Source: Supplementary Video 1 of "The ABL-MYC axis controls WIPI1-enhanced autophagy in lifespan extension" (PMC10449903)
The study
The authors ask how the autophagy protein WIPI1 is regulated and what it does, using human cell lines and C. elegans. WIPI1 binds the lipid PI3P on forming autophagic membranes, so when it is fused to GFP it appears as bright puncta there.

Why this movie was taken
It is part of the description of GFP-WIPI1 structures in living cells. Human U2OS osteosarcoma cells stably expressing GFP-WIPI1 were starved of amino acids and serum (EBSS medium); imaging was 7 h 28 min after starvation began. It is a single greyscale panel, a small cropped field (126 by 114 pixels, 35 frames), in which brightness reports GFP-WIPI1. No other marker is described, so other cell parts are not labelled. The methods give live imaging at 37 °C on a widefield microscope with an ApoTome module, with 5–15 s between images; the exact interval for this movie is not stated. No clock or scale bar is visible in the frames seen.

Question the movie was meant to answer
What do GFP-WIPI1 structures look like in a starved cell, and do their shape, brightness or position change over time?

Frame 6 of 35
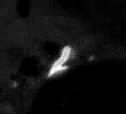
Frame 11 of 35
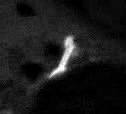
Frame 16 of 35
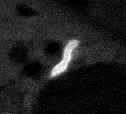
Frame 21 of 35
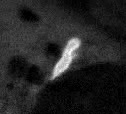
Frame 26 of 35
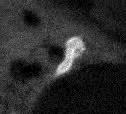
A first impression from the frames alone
The structure loses most of its WIPI1 contrast while keeping a continuous body and growing wider. The earlier notes put the body at about nine times the cytosol in frame 6 and below twice by frame 35, yet it does not fragment or vanish. From about frame 13 its length is roughly kept while it becomes visibly broader. Uniform bleaching would dim the cytosol equally and keep the ratio. Possible causes are spreading or unfolding of stacked membrane, net WIPI1 release as PI3P is turned over, and drift out of focus. If release dominates, the membrane outlives its WIPI1 coat, which would separate PI3P signalling from membrane disassembly. Selective bleaching of a slowly exchanging bound pool, replenished poorly from the cytosol, is another explanation that the ratio test does not exclude.

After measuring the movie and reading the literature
Autophagy structure widens as its marker dims
In one starved human cell, a large structure marked by the autophagy protein WIPI1 becomes wider and steadily fainter relative to its surroundings while staying in one piece. Over the most reliable frames about half of the fading goes with the larger area, and the cause of the rest could not be tested.

WIPI1 binds PI3P on membranes that will become autophagosomes. In this movie one large WIPI1-coated body beside the nucleus of a starved cell dims relative to the cytosol without breaking up. The tests that would say why (a membrane marker, z-stack, FRAP, light-dose series) do not exist for it, so the cause stays open.

The fall itself is real. Frames appear individually stretched, so nucleus and cytosol were used as references. The body drops from 9.0 times cytosol at frame 6 to 5.8 at 16 and 2.4 at 35. It falls in 9 of 9 threshold and patch settings up to frames 25-28; afterwards 6 of 9 keep falling and 3 are flat. 'Below twice' at the end holds for 1 of 3 patches. Over frames 12-27, after the clipped early frames and before the bright dot, core excess falls 2.15-fold, area grows 1.47-fold and the in-plane total falls to 0.72. About half of the dimming therefore goes with area. Some late area is a side lobe.

Defocus of the whole field is a poor sole cause, since body edges stay sharp, although the nuclear edge softens at frames 30-32. Movement of the body out of the plane is not excluded. Bleaching is likely but, under a whole-field lamp, should affect bound and free protein alike (inference).

In the one other live recording, 1 measured body spreads over the nucleus: excess falls from 136 to 47 grey levels while area rises from 229 to 546 pixels and the total stays at about 0.74-0.82. Other results there go against simple dilution. The same body first grew 1.7-fold with no dimming, its total in Video 4 rises threefold, and at least 2 other bodies fade without visible widening.

The paper calls such bodies 'highly dynamic', shows 0 s and 10 s, and reports disappearance after LY294002. I found no description of this fading or widening in the parts read; Fig. 6 and the supplementary images were not opened. The nearest known result, in PMC10329651, is that U2OS omegasomes last about 330 s and WIPI2 leaves before DFCP1; those are small constricting rings.

My reading is spreading plus unresolved loss, about 50%. What is seen is 2 of 2 measured bodies dimming as they widen. That the membrane outlives its WIPI1 coat is untested.

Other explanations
1. Net WIPI1 release, membrane outliving its coat: about 20% as dominant. For: integral falls up to frames 25-28 in 9 of 9 settings; at least 2 bodies in the other recording fade without visible widening; such bodies disappear when PI3P synthesis is blocked, mean times about 350 and 480 s read by eye from Fig. 5d. Against: no membrane marker, so membrane without coat is never seen; after frame 28 the integral falls or rises depending on the cytosol patch.
2. Movement out of the optical section: about 20%. For: one plane only; small puncta vanish by frames 8-9; nuclear edge softens at frames 30-32. Against: body edges stay sharp and new detail appears late. A body moving in a cell that stays in focus is not excluded.
3. Bleaching with a distorted reference: about 10%. Noise rises relative to signal, so overall dimming is likely. Uniform bleaching keeps the ratio, and whole-field lamp illumination exposes bound and free GFP alike (inference from Methods), which weakens the slow-exchange version. Autofluorescence or an ApoTome noise floor in the 'cytosol' could still compress the ratio; not tested.
4. Display scaling alone: rejected for the ratio, but it explains part of the dark look of frames 29-35.

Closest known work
Nearest: PMC10329651 (opened): U2OS omegasomes in EBSS live about 330 s, expand, then constrict; WIPI2 appears nearly together with DFCP1 but dissociates earlier. Same: a WIPI leaves while part of the structure persists, within minutes. Differs: WIPI2 on small rings that shrink. Left as new: one several-fold larger WIPI1 body, in each of two recordings, that widens while dimming; the departure of WIPI1 from a persisting membrane is not shown here.
PMC9562894 (opened): omegasomes grow to about 1 um, then shrink and disappear; DFCP1/ATG13.
PMC3543385 (opened): sorts GFP-WIPI-1 structures into large elongated perinuclear, lasso-like, large circular and small dots; static, no fading in the passages read.
PMC4493456 (opened): review; WIPI4 might dissociate at closure, WIPI1 found on autophagosomes; no live kinetics in the passages read.
PMC11555699 (opened): omegasome review; search terms gave nothing on WIPI1 loss.
PMC10449903 (opened): source.

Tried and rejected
Raw intensity over time: unusable, frames are auto-scaled. Noise as an absolute ruler: confounded by changing compression and ApoTome noise. Cytosol-nucleus normalisation in Video 5: the cytosol patch was about as dim as the nucleus and gave negative ratios, so excess over nucleus was used. Segmentation of the left-cell body (D), the crescent (C, cytosol included) and the nuclear patch (B) in Video 5: unreliable, described by eye or not used. Video 5 after frame 394: nuclear level falls towards the closing fade-out, not used. Video 4 time point 32: segmentation missed much of the sheet; time point 25 merged other pixels. Video 2: no time information. Searches on WIPI1 FRAP, live kinetics and perinuclear bodies gave no direct match.

